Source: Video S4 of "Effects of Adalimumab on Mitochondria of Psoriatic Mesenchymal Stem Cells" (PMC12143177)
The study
The authors isolate mesenchymal stem cells (MSCs) from skin biopsies of psoriatic patients and healthy controls, and examine mitochondrial shape and function with or without the anti-TNF-alpha antibody adalimumab, before and after oxidative (H2O2) or inflammatory (LPS) stress.

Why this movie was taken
It is the healthy-control, LPS-treated case (C-MSCs, no adalimumab), to be compared with similar movies of patient cells. Living human cells were transfected with mito-cherry, a fluorescent protein targeted to mitochondria, shown here in greyscale (bright = mitochondria). Single panel, epifluorescence channel only, on a Nanolive 3D Cell Explorer Fluo (60X); frames are exported as maximum-intensity projections. The caption gives LPS treatment for 2 h; the exact moment of addition relative to the first frame is not stated. The printed clock runs from 0 to 136 min over 35 frames, about 4 min apart if evenly spaced (the methods give acquisition every 2 min). Scale bar 10 µm.

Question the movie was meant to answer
What do the shape and connectivity of the mitochondria look like over time in a control MSC exposed to LPS, and do they change?

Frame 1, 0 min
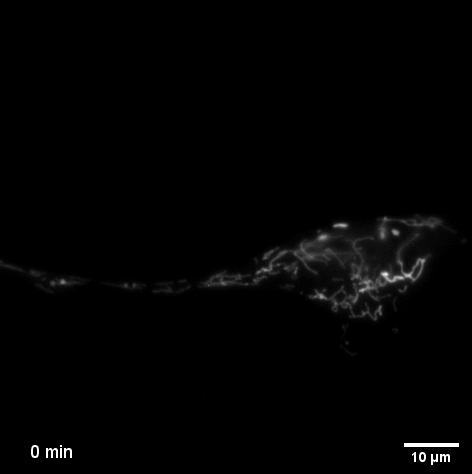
This human mesenchymal stem cell holds a mitochondrial population that is still largely tubular. In the cell body, mito-cherry fills long, curved, in places branched threads, several of them many micrometres long, with small rings on the lower side, where thin mitochondria extend into a faintly marked part of the cell. The refractive-index film of the same cell (Video S3) places the nucleus, with two nucleoli, in the upper middle of the body, with threads crossing above or below it; around it the cytoplasm is packed with small round vesicles, so the dark gaps between threads are not all nucleus. In the long, thin process, the mitochondria are shorter, lie along its axis and are separated by gaps, probably because they line up on bundled microtubules in a narrow space.

In mammalian cells generally, mitofusins and OPA1 fuse mitochondria and Drp1 divides them, while microtubule motors move them; the balance sets network shape. LPS acts through TLR4, which human MSCs express (PMC8178267), and through NF-κB (PMC6945778). In LPS-treated cartilage endplate cells, signalling to Drp1 favours fission (PMC11984661). The movie asks whether a healthy-donor network fragments, swells or holds its shape.

A few compact, bright ovals near the upper edge may be swollen or clumped mitochondria, or tubules seen end-on or out of focus. Because the time of LPS addition is unknown, they cannot be called a response, nor this frame an untreated baseline.

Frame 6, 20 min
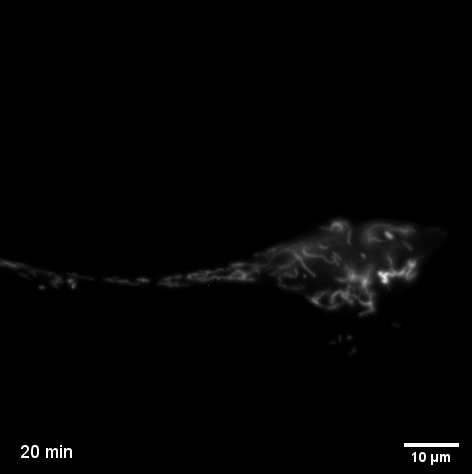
The mitochondria are remodelling within minutes without a general collapse into fragments. On the lower side of the cell body, the small rings and branches rearrange into a long loop by 8 min, then into longer curved tubules that still persist at 20 min. Motor pulling along microtubules, combined with fusion and fission, would produce this, though overlap in the projection can mimic junctions.

The brightest tubule, beside the central cluster, appears separated from it by 16 min. This may be a fission event, or its link may have left focus. The thickened look of the body at 20 min is mostly defocus, so it is not evidence of swelling.

In the process, mitochondria spread into the empty stretches between 12 and 20 min, probably through transport along its axis. The faint outlying threads become short pieces, perhaps local fission. One upper oval now shows a curved tubule, which favours a folded or end-on tubule over swelling there; its neighbour remains compact.

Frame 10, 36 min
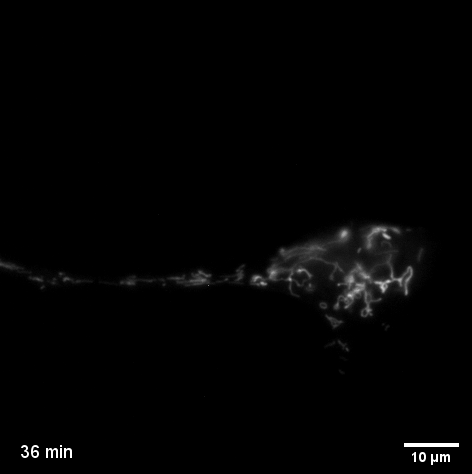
The mitochondria keep changing shape, fragmenting locally while long branched tubules persist. The lower loop comes apart by 24 min. By 28 min a thin tubule reaches into the faint lower extension, probably drawn out along microtubules; it then shortens into a branched piece, and by 36 min a small angular mesh and a separate ring lie nearby, consistent with retraction and fission.

The brightest mitochondrion contracts into blobs, then opens into a narrow hairpin by 32 min, so its bulk was probably a folded tubule, not lasting swelling. A continuous-looking branch links it toward the central cluster at 36 min, through refusion or simply a return to focus.

Several rings about 1–2 µm wide are now clear. Rings can form under oxidative stress in other cells, but they were present at 0 min, and sharper focus helps reveal them.

The cell itself is changing shape: its tapered neck narrows while the margin opposite the process draws in by about 3 µm, carrying the mitochondria there with it, so some network rearrangement is probably imposed by a contracting cell body. Mitochondria refill the gap in the process, probably by transport. The upper oval that looked curved at 20 min is compact again, weakening my folded-tubule reading.

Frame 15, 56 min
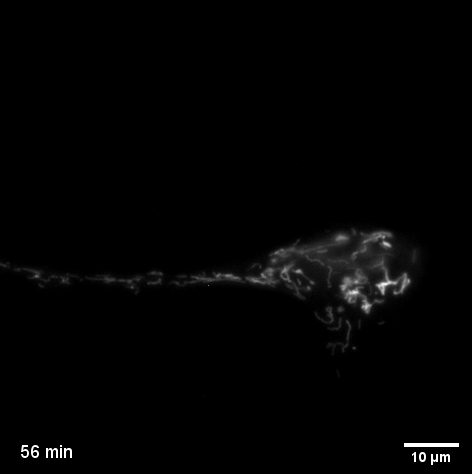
The network is still in dynamic balance, with mitochondria lengthening in one place while they bunch up in another. In the lower extension, the angular mesh gives way by 44 min to rings and short tubules. A straight tubule then lengthens away from the cell body and by 56 min seems to meet the outlying pieces, probably through microtubule-based transport and perhaps fusion. That argues against one-way fragmentation there.

The central cluster does the opposite: its hooked arms shorten and it packs into a tighter clump, probably by retraction, though overlap could exaggerate this. The brightest mitochondrion collapses into blobs at 44 min and reopens by 48 min, again favouring folding over lasting swelling. Its link to the cluster is not maintained, so refusion there is doubtful.

A tubule stretches from the neck along the lower edge by 52 min, then shortens. Mitochondria also close the gap between process and neck. The small upper-edge oval hardly changes, so it may be a stably compact mitochondrion. None of this can yet be assigned to LPS.

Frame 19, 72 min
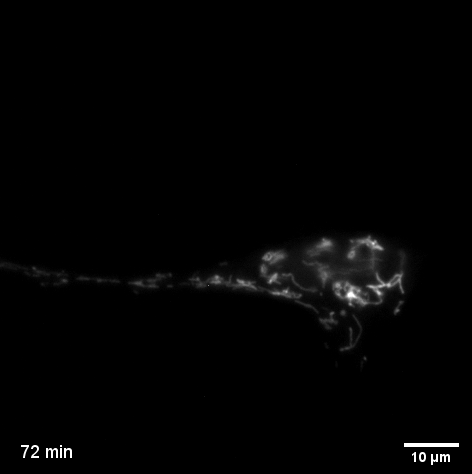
The mitochondria keep exchanging long connections for compact groups, still without wholesale fragmentation. From 64 min a tubule runs from the neck along the cell's lower edge, reaching the base of the lower extension by 68 min, probably pulled along microtubules. Meanwhile the neck meshwork splits into this lower strand and a ring-rich group on the upper shoulder, while gaps reopen in the process.

The split accompanies a change in the cell: the nucleus, tracked in Video S3, shifts about 2 µm toward the neck and the extension, and the neck begins to widen. Its mitochondria are probably being spread apart as the cell body moves in.

The central cluster tightens around a bright focus fringed with small rings, suggesting that tubules are looping or stacking there; by 72 min it outshines the formerly brightest mitochondrion. That mitochondrion thins into branched arms, one of which curves toward the cluster and appears joined to it at 68 and 72 min. This lasting contact makes fusion more plausible than before, though overlap remains possible.

In the extension, a second tubule appears and converges with the first, while nearby rings bunch up. The upper-edge oval comes to touch the neighbouring arch, so its outline can no longer be separated, through contact or overlap. These opposing changes show no clear shift toward fission.

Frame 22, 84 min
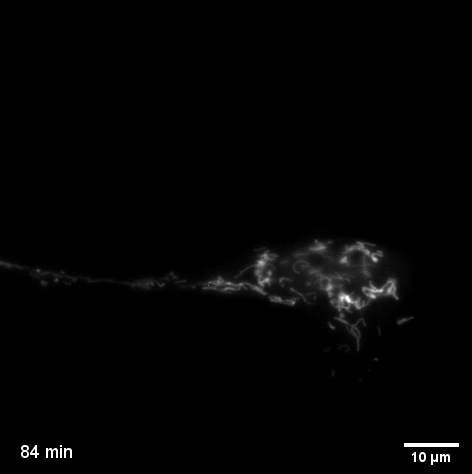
The mitochondria are still reshaping by exchange rather than drifting toward fragments. In the lower extension, the ring-bearing group opens out by 76 min and becomes a branched thread by 80 min, while the long hooked tubule straightens and forks. By 84 min several arms converge on one stem, probably through tubules sliding along crossing microtubules, perhaps with fusion. Rings giving way to tubules here argues against rings being a fixed stress-damaged state.

Connections fail elsewhere: the strand along the lower edge withdraws from the extension by 80 min, and its end is a separate piece by 84 min, consistent with retraction and fission. Meanwhile a thin tubule bridges the neck and the upper-shoulder group.

The central cluster puts out small loops and arms but keeps its bright focus, so its packing is only partly undone. Its contact with the formerly brightest mitochondrion is clear to 80 min but uncertain at 84 min, keeping fusion plausible, not shown. A small outlying mitochondrion lengthens, bends and moves outward. Cytoplasm does reach past the main network: in Video S3 a thin sheet has closed much of the opening beside the extension by 84 min, giving mitochondria new ground.

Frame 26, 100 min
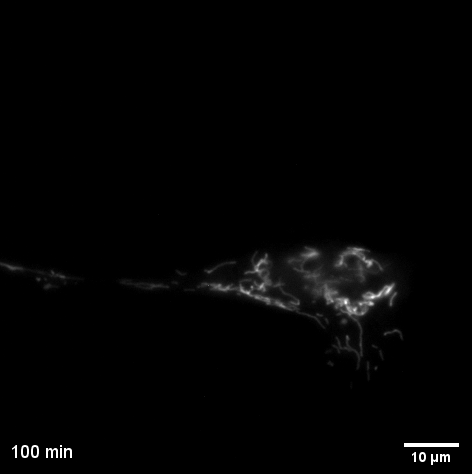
The mitochondria are pushing long tubules back into places they had left, so the earlier breaks look reversible. The lower-edge strand, withdrawn at 84 min, lengthens again from 88 min, and by 100 min a thin thread from it nears the lower extension. In the extension, loops give way to a long tubule that appears joined to the central cluster from 92 min; a branched piece lies beside it at 100 min. Microtubule pulling, perhaps with fusion, fits both.

The cell body keeps moving toward the neck and the extension, and the neck is now about 8–9 µm across where it was about 3 µm at 40 min. In this widened neck a separate tubule appears above the neck-to-shoulder bridge at 88 min and lengthens along the upper edge by 92 min, as the bridge itself disappears.

Other links fail. The formerly brightest mitochondrion separates from the cluster at 88–92 min before meeting it again, which weakens the case for lasting fusion; its outer arm is detached by 100 min, possibly by fission.

A gap of roughly 10 µm opens in the process as its middle mitochondria shift toward the cell body, probably by transport. One round body below the cluster persists and may be a swollen mitochondrion or a defocused ring; nearby tubules stay thin, arguing against general swelling.

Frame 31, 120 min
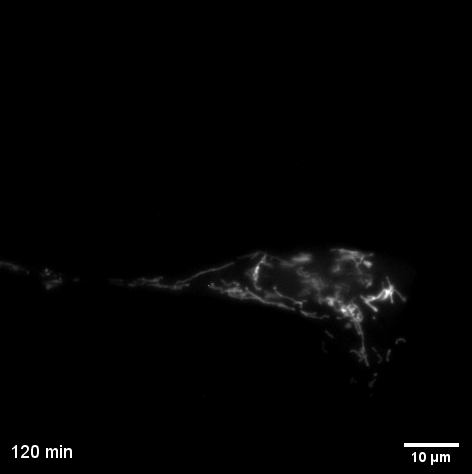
The mitochondria are rejoining the neck to the near part of the process while breaking into shorter units elsewhere. The free tubule along the neck's upper edge hooks down to the lower neck strand at 104 min but has let go by 108 min. It then lengthens between 112 and 116 min, and by 120 min it seems to meet the process mitochondria, as the lower neck strand draws back. Microtubule transport, perhaps with fusion, would explain this. It does not restore the whole route: the middle of the process stays almost empty of mitochondria over about 9–15 µm.

Beyond that gap, streaks give way from 108 min to a granular cluster that persists. This could be local fission, or bunching of short mitochondria out of focus.

The lower-edge thread breaks by 104 min, leaving a separate tubule, so its return was brief. In the extension, two tubules converge, align side by side and shorten into a branched stem, amid scattered short pieces.

The formerly brightest mitochondrion separates from the ring-rich central cluster by 112 min but seems to regain its outer arm, becoming spiky and branched. Fusion probably still operates; a general shift toward fission is not evident.

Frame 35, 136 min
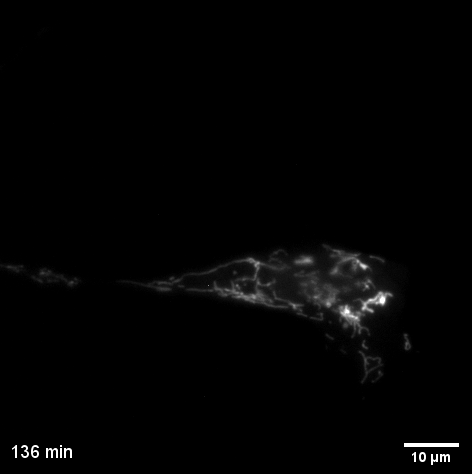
The mitochondria divide and reconnect, or appear to, right up to the end of the movie, with no net collapse into fragments. In the lower extension, the stem from the central cluster breaks by 128 min and is beaded by 132 min. By 136 min only a short hook remains in the gap, consistent with fission and retraction. Beyond the break, the detached piece forms a small loop, sends out an arm and becomes a polygonal mesh, probably through branching and fusion, though crossing tubules could mimic junctions.

The neck's upper tubule loses its reach to the process by 128 min and turns into a row of beads at 132 min, yet is smooth and reaches the near process again at 136 min. Such quick recovery suggests transient pearling, or fission followed by refusion. The stem is beaded in the same frame, so a brief signal or stress acting across the cell, including the imaging light, is possible. A branched tubule now bridges the neck's two edges.

In the process, the gap of about 11 µm remains open. Beyond it, the granular cluster opens into short threads, so bunching or defocus now seems likelier than lasting fragmentation. The brightest mitochondrion retracts its spikes around a bright knot. This control cell thus keeps a plastic, largely tubular network; without an untreated baseline, LPS's contribution remains unresolved.

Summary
In this control MSC, mitochondria form a network that motors probably pull along microtubules while fusion and fission probably join and cut it; the movie shows the shape changes, not the machinery. At 0 min most are curved or branched tubules in the cell body and shorter, aligned pieces in the process. By 36 min the lower loop has come apart into a mesh and rings, the neck has narrowed and the margin opposite the process has drawn in. The cell body then moves: in the refractive-index film of the same cell (Video S3), the nucleus travels about 7.5 µm toward the neck and lower extension between 36 and 136 min, and the neck widens from about 3 to 9 µm. By 72 min the neck meshwork has split into a lower-edge strand and a ring-rich upper group, and the central cluster has packed tightly. Long tubules re-enter the lower extension by 100 min, while a gap of roughly 10 µm opens in the process and stays. Late on, the extension's stem breaks (128 min) and its detached part becomes a polygonal mesh (136 min). The neck's upper tubule beads at 132 min but is smooth at 136 min. Local breaks are mostly offset by lengthening and apparent reconnection, so the cell redistributes mitochondria as it moves without losing its tubular network.

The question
The movie answers this partly. Shape and connectivity change continually: tubules, rings, branches and compact groups replace one another within minutes. There is no sustained collapse into fragments and no general swelling: separate mitochondrial pieces number about 40 in the first five frames and 38 in the last five, and connected lengths fall in mid-movie and recover. The same count finds clear fragmentation in the H2O2-treated control cell (Video S2), where pieces rise from about 90 to 120 and connected length more than halves. Individual junctions are less certain, because crossing tubules in a projection, or defocus, can mimic fusion or breakage. Whether LPS causes any change is not answered: the time of addition is unknown, this is one cell, and there is no untreated baseline. Subtle shifts in fission rate or function could be missed.

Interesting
First, the neck's upper tubule beads at 132 min and is smooth by 136 min, and the extension's stem is beaded in the same frame. This could be transient pearling, which calcium entry can trigger within seconds elsewhere (PMC13627768), or fission and refusion. Imaging light is another candidate: it causes reversible pearling in fibroblasts loaded with red mitochondrial dyes when fission is restricted (PMC11853634). Confidence in the reversal is good, in its cause low. Imaging every few seconds with a calcium reporter, at varied light doses, would help.

Second, the mitochondrion that is brightest at first touches the central cluster repeatedly (68–80, 100 min), yet the cluster's focus outshines it from about 72 to 88 min. Packing and overlap probably set brightness here, so it cannot tell whether contents mix. Confidence is moderate; photoactivating a matrix protein in it would show whether contents spread.

Third, the cell body moves while its far margin retracts, and in Video S3 a thin sheet and vesicle-rich cytoplasm advance into the lower extension from 84 min. Mitochondria fill this region more densely, but their farthest reach from the nucleus hardly changes, so they probably travel with the moving cell as well as along tracks. LPS promotes MSC migration in other work (PMC6945778), but nothing here links it to this movement. Confidence is high for the movement, low for its cause. Untreated cells, and microtubule or Miro1 disruption, would test both.

